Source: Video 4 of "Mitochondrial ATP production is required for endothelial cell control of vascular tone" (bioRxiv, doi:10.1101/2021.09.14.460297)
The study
The authors image the living endothelium of intact arteries, cut open and pinned flat, and use inhibitors to test whether mitochondrial energy production matters for endothelial calcium signalling and control of artery diameter.

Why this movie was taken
It is a paired test on one field of a mesenteric artery (rat, as far as the text indicates). Endothelial cells are loaded with the calcium dye Cal-520/AM. Left half: before oligomycin, an inhibitor of the mitochondrial ATP synthase; right half: after incubation with it (2.4 µM; 40 min per the methods). In each half: top left, fluorescence relative to baseline (F/F0; blue 1.0 to red 2.0); top right, map of 196 cell locations, five coloured; middle, traces of those five randomly chosen cells; bottom, heatmap with one row per cell. The traces and heatmap fill in as time runs. Acetylcholine (10 µM) is added to flowing saline at about 0.5 min, marked "ACh". Recorded at 10 Hz for 2 min; 40x objective; field 333 x 333 µm; scale bar 50 µm.

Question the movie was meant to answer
How does calcium in these cells behave before and during acetylcholine, and does this differ between the two conditions?

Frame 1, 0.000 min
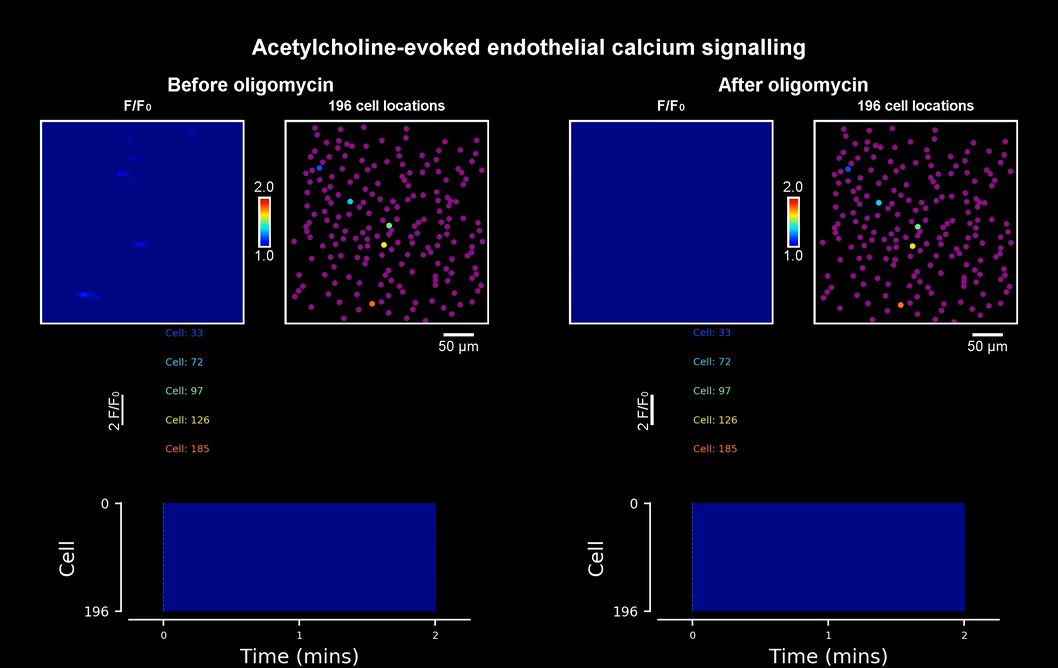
This is the inner lining of a mesenteric artery, a single sheet of endothelial cells that sense blood-borne signals and tell the underlying muscle to relax. In endothelium generally, acetylcholine binds muscarinic (M3) receptors, and phospholipase C then makes IP3, which opens IP3 receptors on the endoplasmic reticulum. Calcium release, then entry from outside, activates nitric oxide synthase and calcium-gated potassium channels, which relax the muscle. Pumps that refill the store and extrude calcium consume ATP, as does resynthesis of the IP3 precursor lipid. Oligomycin blocks the mitochondrial ATP synthase, so comparing the same 196 cells before and after tests whether the signal needs that ATP, or whether other sources such as glycolysis suffice.

No agonist is present yet, and nearly all cells sit at resting calcium, with Cal-520 near F/F0 1.0. Before oligomycin, a handful of scattered cells show weak, local rises, probably spontaneous IP3-receptor release; these spots are elongated along a shared direction, as expected if the cells lie along the vessel axis. After oligomycin none is visible. That could mean quieter basal signalling, but one instant cannot establish it, and because F/F0 is relative, it says nothing about whether absolute resting calcium differs.

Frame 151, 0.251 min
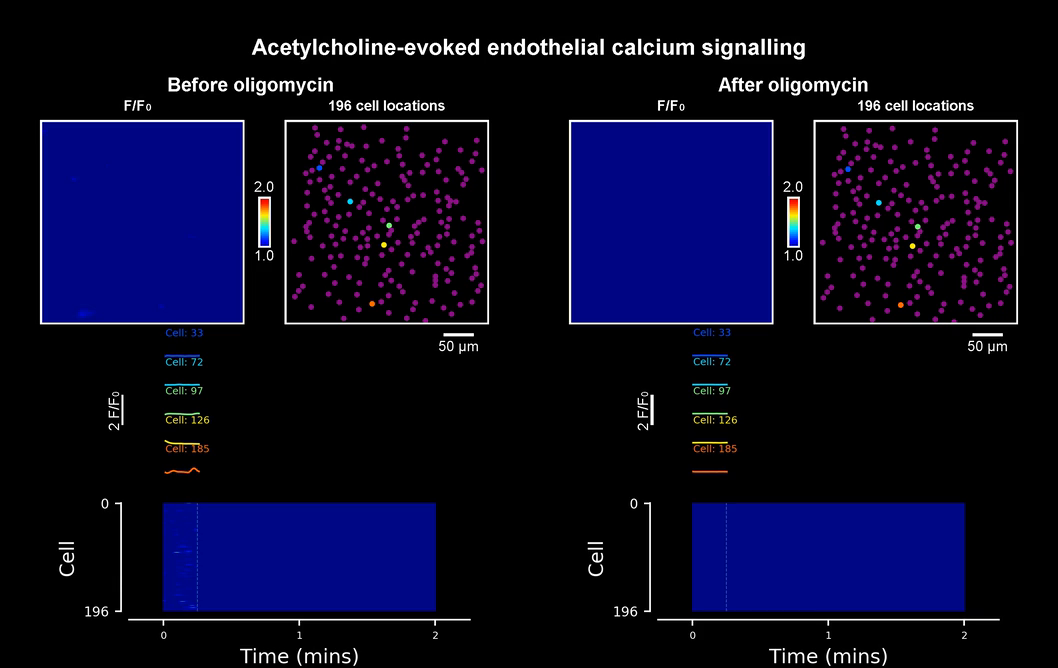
Without any agonist, the endothelium before oligomycin keeps producing brief, small calcium rises in single cells, now here, now there, while most cells stay at rest. Each fades within about 3 s and none spreads as a wave across the sheet. Cell 126 settles from a slightly raised start, and cell 185 makes two small rises, near 0.06 and 0.21 min. The second overlaps a stronger rise in a cell about 40 µm away, and both have nearly gone by 0.25 min. Such local, asynchronous events fit spontaneous IP3-receptor release that pumps quickly clear; in rat arteries, basal events of this kind are blocked by the IP3-receptor inhibitors 2-APB and caffeine (PMC6341391).

After oligomycin, the same cells show no detectable events for 15 s: all five traces are flat and the heatmap is blank. This strengthens the earlier hint of quieter basal signalling. Less ATP might limit store refilling, IP3 production or IP3-receptor opening, but poorer dye responsiveness or run-down over the 40 min incubation could also silence the signal. Nothing yet shows whether these cells can still release calcium.

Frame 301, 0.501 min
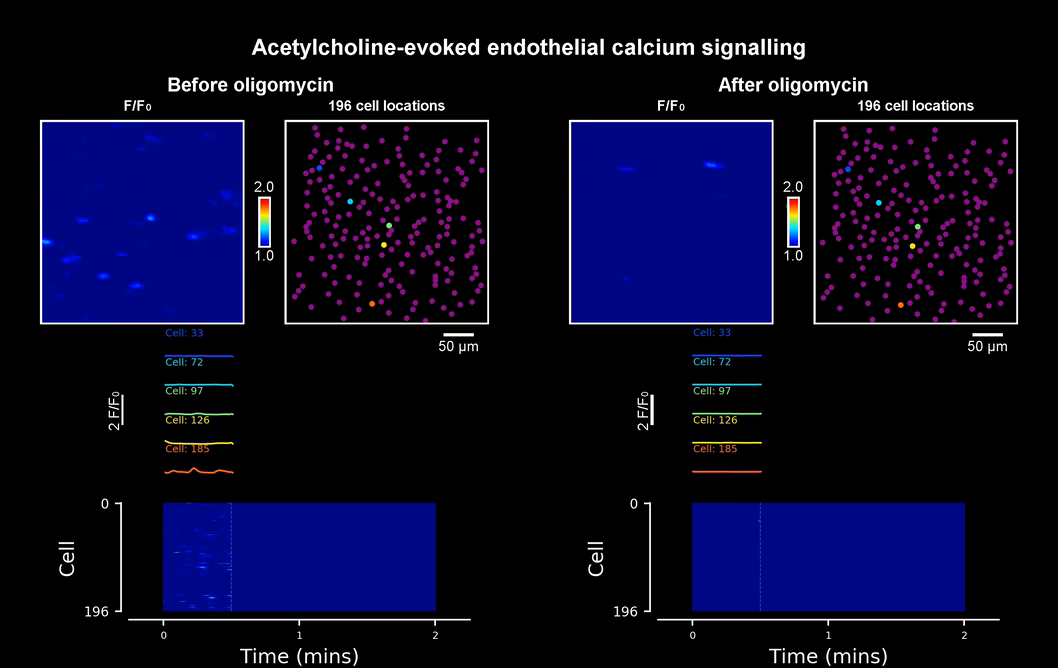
Acetylcholine is probably just reaching the endothelium, and its most sensitive cells are starting to release stored calcium. Before oligomycin, basal activity stayed sparse until about 0.46 min, with brief rises such as a small third one in cell 185 near 0.41 min, and once, near 0.27 min, about six well-separated cells within 2 s. By 0.50 min, roughly a dozen scattered cells are raised together, more than in any earlier moment. They are spread among resting neighbours rather than forming a front, which fits each cell crossing its own IP3 threshold; in intact pressurized arteries, endothelial cells differ widely in acetylcholine sensitivity (PMC4836367). The agonist is not yet marked, and the earlier group of six shows that basal events can coincide, so part of this could still be basal activity.

After oligomycin, the sheet stayed silent for nearly 30 s, then two cells rose clearly and a third faintly. These cells, at least, can still release calcium and report it, so the earlier silence was not complete dye or store failure. Fewer cells have responded so far, but slower agonist arrival or lower sensitivity could explain that as well as lost ATP.

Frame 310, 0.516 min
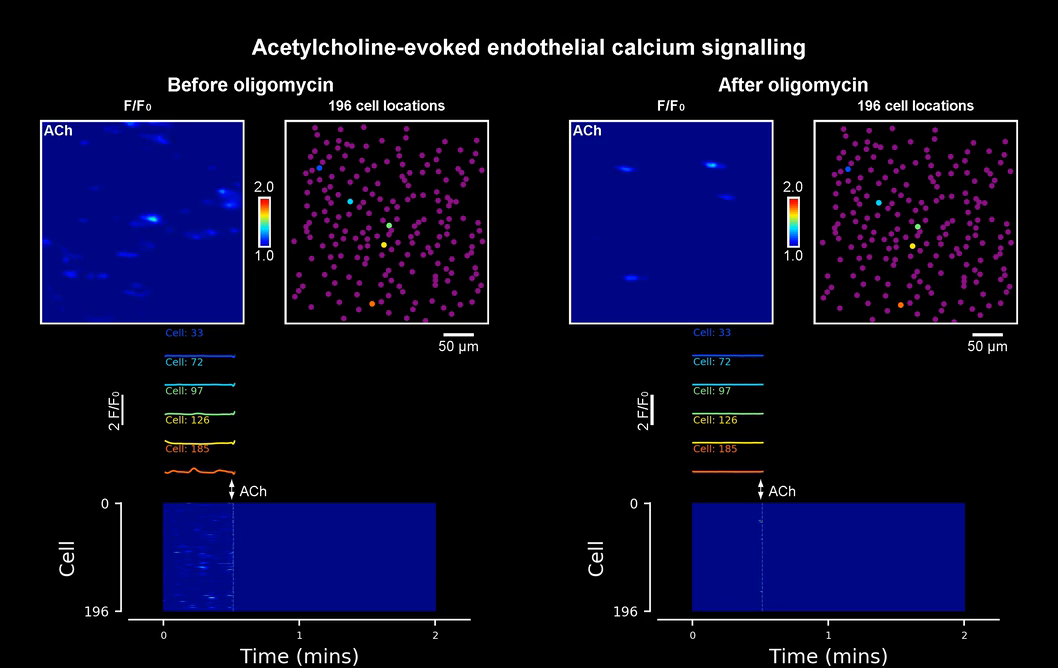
Acetylcholine is now marked as present, and the endothelium is in the first second of its response, with single cells switching on independently. Before oligomycin, a central cell's calcium climbs further, and new cells rise near one edge of the field. Four of the five traced cells (72, 97, 126, 185) turn up slightly at the very end, too little yet to separate from baseline drift. Several of the dozen cells I linked to acetylcholine, including one at the field edge, have already faded, so some of that burst was probably basal activity.

After oligomycin, the two early cells brighten, the faint third grows clear, and a fourth joins them; none is declining. They lie far apart, which argues against calcium passing between neighbours. So IP3-linked release probably still works in these cells, but all five traced cells remain flat. Whether lost ATP reduces recruitment or only delays it cannot be judged within one second.

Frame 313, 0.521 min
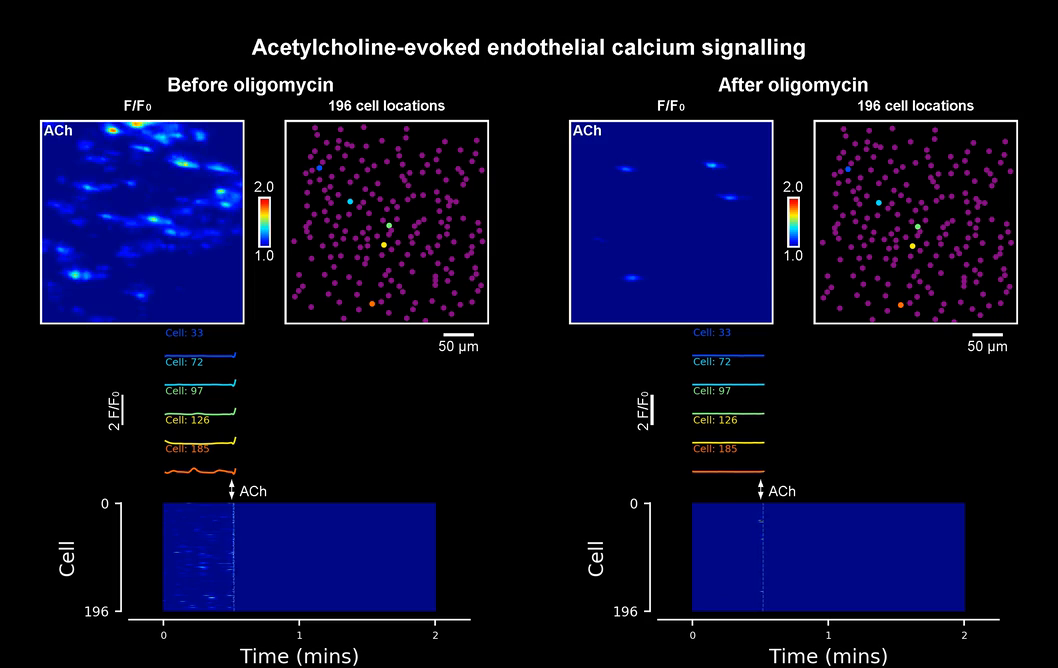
Before oligomycin, acetylcholine is now recruiting the endothelium en masse: within about 0.3 s, the number of visibly raised cells grows from roughly ten to nearly forty, and many are still brightening. All five traced cells turn upward, cell 33 now included, so the slight upturns I set aside as possible drift were probably real response onsets. Intercellular calcium waves usually travel at tens of micrometres per second, too slow to link cells across this field in that time. Near-simultaneous IP3-receptor release in many cells fits better, made abrupt because released calcium further opens those receptors. The strongest rises cluster near one edge, where F/F0 reaches about 1.6, while many cells toward the opposite edge remain dim. This could reflect agonist arrival or clustered sensitive cells.

After oligomycin, the faint third cell strengthens and perhaps a fifth barely appears, but there is no comparable surge and the five traces stay flat. The gap in recruitment is now large, though a delayed response remains possible.

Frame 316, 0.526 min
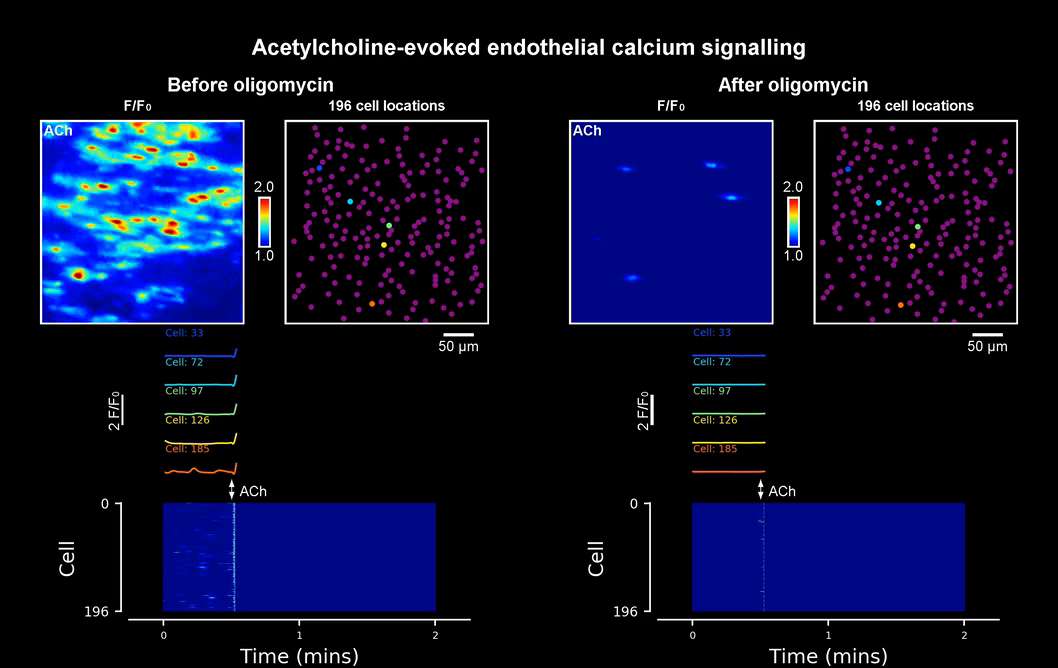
The endothelium before oligomycin is in the steepest phase of its acetylcholine response. In about 0.3 s, scattered active cells become a largely continuous raised field, the heatmap lights along most of its rows, and all five traced cells climb steeply together. This speed suggests regenerative IP3-receptor release outpacing calcium clearance, while new peaks arising in separate places again favour parallel recruitment over one cell-to-cell wave. Only a handful of cells approach F/F0 2.0, the top of the displayed scale; most are still below 1.5, so they have started to release but are far from their peak. The strongest are no longer confined to one edge but extend through the middle of the sheet, so the earlier clustering reflected partly the order of onset. One corner opposite that edge still lags, although weak rises are starting beside it and cell 185, on that side, is climbing. Later agonist arrival or lower sensitivity could explain the lag.

After oligomycin, the third cell brightens further, the possible fifth stays barely detectable and no other cell joins. The five traces remain flat, so the contrast widens, but a late response is not excluded.

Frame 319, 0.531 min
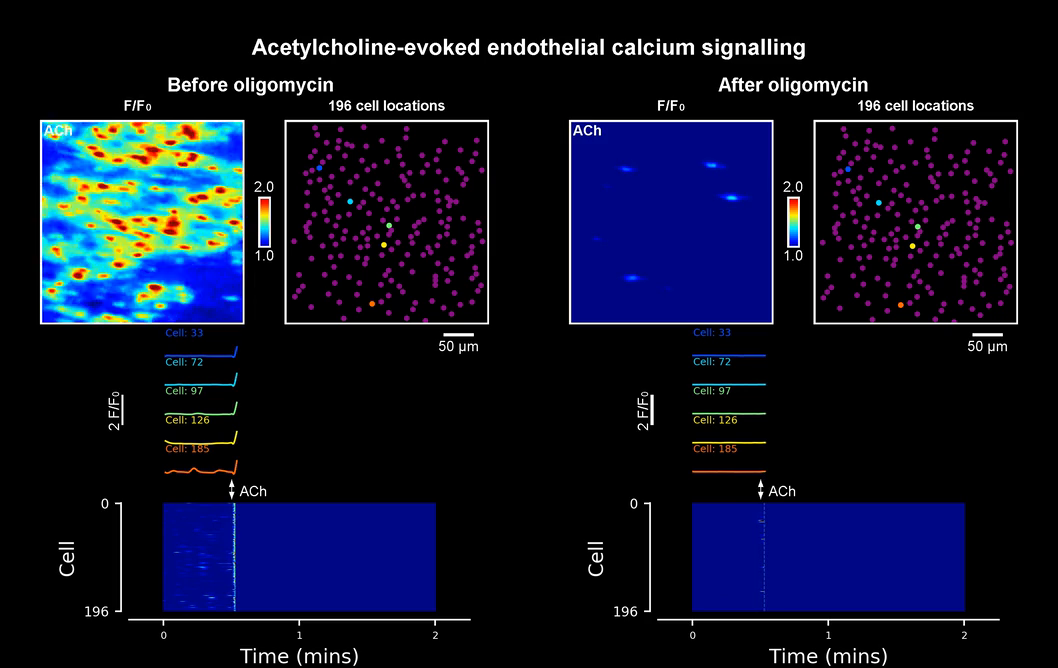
Before oligomycin, calcium release still outpaces clearance in most of the endothelium, so this remains the rising phase of the acetylcholine response. Within another 0.3 s, many more cells reach the top of the displayed scale, cells between the earlier peaks fill in, and all five traces keep climbing without a plateau. The small hottest spots could be regions of strongest IP3-receptor release within each cell, but out-of-focus light may dilute the ratio in thin cell margins and link neighbours artificially. Near cell 185, a separate group strengthens sharply while cells between it and the main active area stay lower, again favouring local triggering. The corner beyond remains largely at rest, with one weak new rise, so its lag is shrinking only slightly.

After oligomycin, the four responders remain active, the fifth is a little more convincing, and one or two barely detectable rises may be starting. Recruitment may therefore be slow rather than finished, but the five traces show no clear response.

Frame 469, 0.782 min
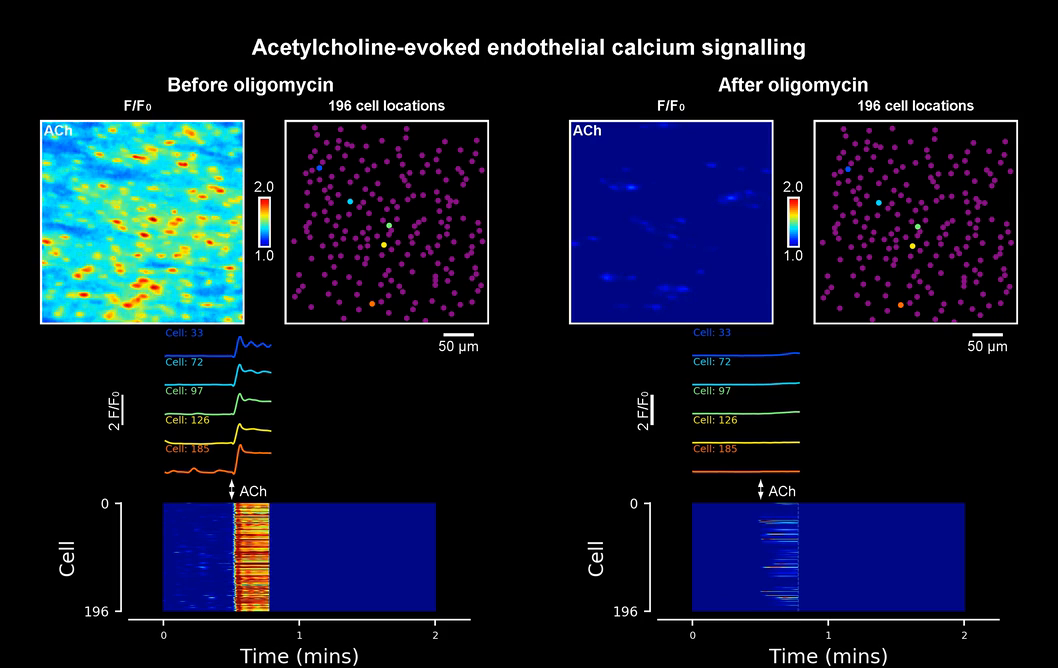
Before oligomycin, the endothelium passes from its rapid release peak into a sustained phase. The lagging corner joins only about half a second behind the middle of the sheet, so its cells were delayed rather than unresponsive. Calcium peaks across the sheet near 0.55 min and falls within 3 s to a level well above rest. Near 0.63 min most cells then make a smaller second rise almost together, about 5 s after the first. After that the sheet settles, but cell 33 keeps oscillating about every 5 s and cell 72 more weakly, while 185 holds steady. The shared second rise probably reflects one round of store refilling and release set in step by the abrupt start. The plateau probably balances continued IP3-driven release and calcium entry against pumping.

After oligomycin, recruitment continues slowly: the heatmap gains scattered active rows until roughly a quarter are raised, while the early responders fade or fluctuate. Most new rises are weak, but two or three isolated cells match the early responders before fading. Cells 33, 72 and 97 creep up slightly, perhaps a slow response or baseline drift; 126 barely changes and 185 stays flat. Since the first responders began near 0.5 min, late agonist arrival now poorly explains the silent majority. Impaired IP3 production, store filling or IP3-receptor opening would fit ATP loss, though run-down or reduced dye response remains possible.

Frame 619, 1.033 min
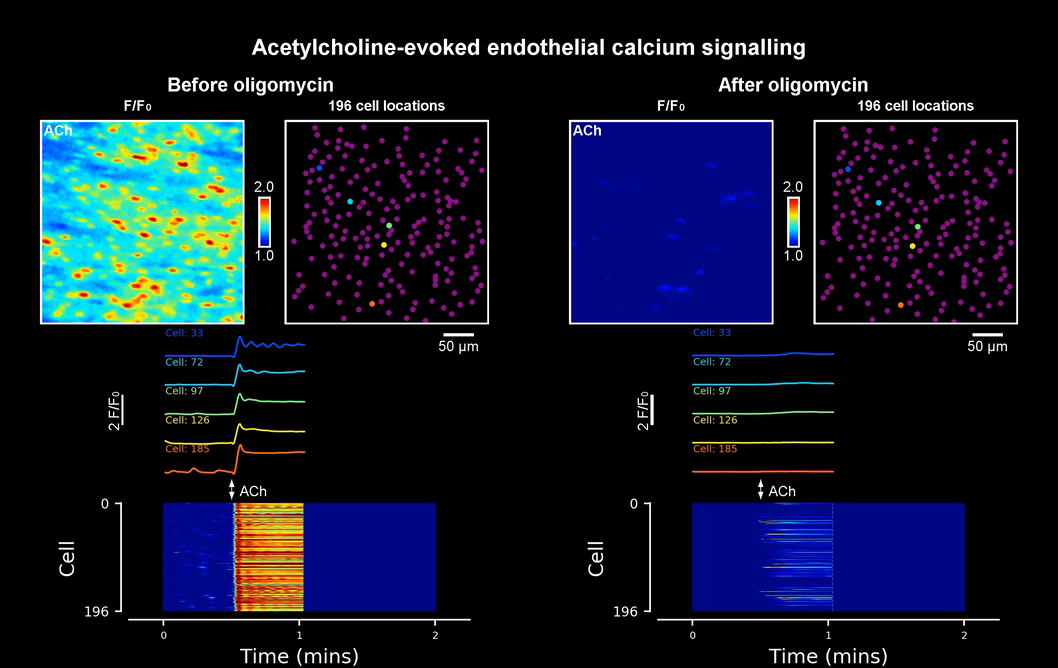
Before oligomycin, the endothelium holds its sustained response with little change, so release and entry still nearly balance clearance 30 s after acetylcholine. Most heatmap rows stay high, and both the hottest spots and the dimmer stretches between them keep their level. Cell 33 keeps cycling about every 5 s, but its rises shrink to small ripples, while cell 72's ripple fades into a steady plateau. Neighbours under the same agonist thus settle into different modes, probably set by each cell's IP3 level and store refilling.

After oligomycin, net recruitment has stalled: about as many heatmap rows are raised as at 0.78 min, a few central cells switching on weakly as others fade, and no sheet-wide plateau forms. Several early responders dim while a pair of cells near cell 185 stays raised. Cell 33's small rise peaks near 0.77 min and falls back, favouring a weak response over the steady drift I allowed for; cells 72 and 97 hold rises of about 0.1 F/F0, roughly a tenth of their response before oligomycin. The declines suggest these cells can still clear calcium, so ATP is probably not exhausted everywhere; generating or sustaining the signal seems more impaired, though run-down remains possible.

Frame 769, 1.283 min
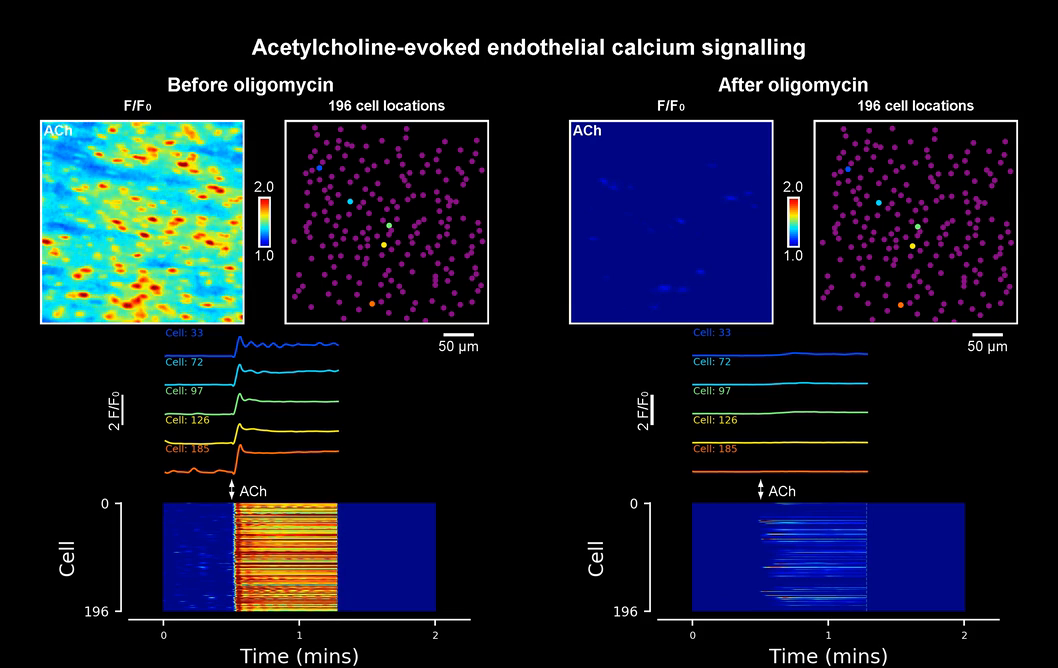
The endothelium before oligomycin holds its plateau 45 s after acetylcholine, with no sign of running down: most heatmap rows stay high, the sheet's mean calcium signal even rises slightly, and cells 72, 97, 126 and 185 remain nearly level. In endothelium generally, such a long plateau depends on calcium entry, because stores alone would empty; this movie cannot separate the two sources. Cell 33's cycle, which had almost faded, returns as two rises near 1.14 and 1.25 min, slower than the original 5 s rhythm and smaller than its first cycles. Its release and refilling therefore continue but less regularly. Its neighbours' steadiness argues against a shared cause such as movement or flow.

After oligomycin, activity declines: fewer heatmap rows are raised than at 1.03 min. The pair near cell 185 and the early responders toward one edge dim, while a small group near cell 33 brightens slightly. Cell 33 itself makes a second small rise, near 1.2 min, and cells 72 and 97 keep their rises of about 0.1 F/F0, while 126 and 185 stay flat. Some traced cells therefore do respond, but at about a tenth of their former size, so simple delay is now an unlikely explanation for the missing plateau. Impaired IP3 production, store filling or calcium entry all remain possible.

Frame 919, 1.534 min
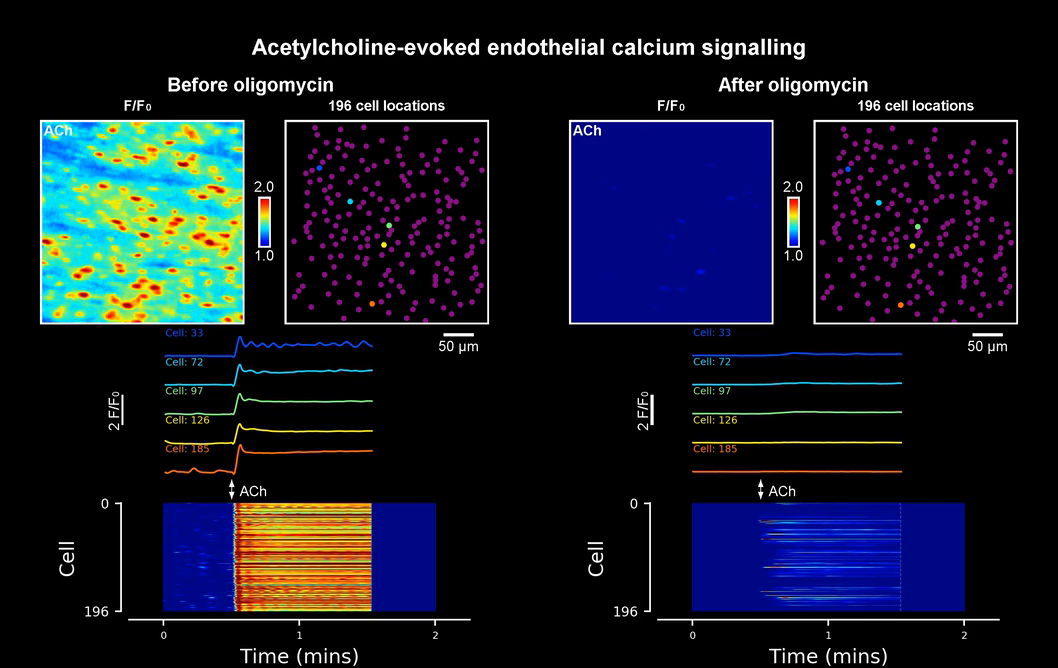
The endothelium before oligomycin still holds its plateau a minute after acetylcholine: most heatmap rows stay high, the hottest spots remain in the same cells, and cells 72, 97, 126 and 185 run nearly level. Cell 33's renewed cycle grows: two larger rises follow, near 1.35 and 1.47 min, about 7 s apart against 5 s at first. Release and refilling can therefore still cycle strongly in this cell. The slower pace might reflect slower refilling or a lower IP3 level, but a few cycles cannot settle it.

After oligomycin, the sparse activity shrinks further. The group near cell 33 and most other weak responders dim toward rest, while one cell between cells 126 and 185 strengthens a little. No clearly new cells are recruited. Cell 97 still holds its small rise and cell 72 makes a second one near 1.5 min, each about 0.1 F/F0, so a weak response can recur a minute after acetylcholine. With acetylcholine still marked present, the other cells cannot sustain their signal, which fits weak IP3 production, store filling or calcium entry; run-down is not excluded.

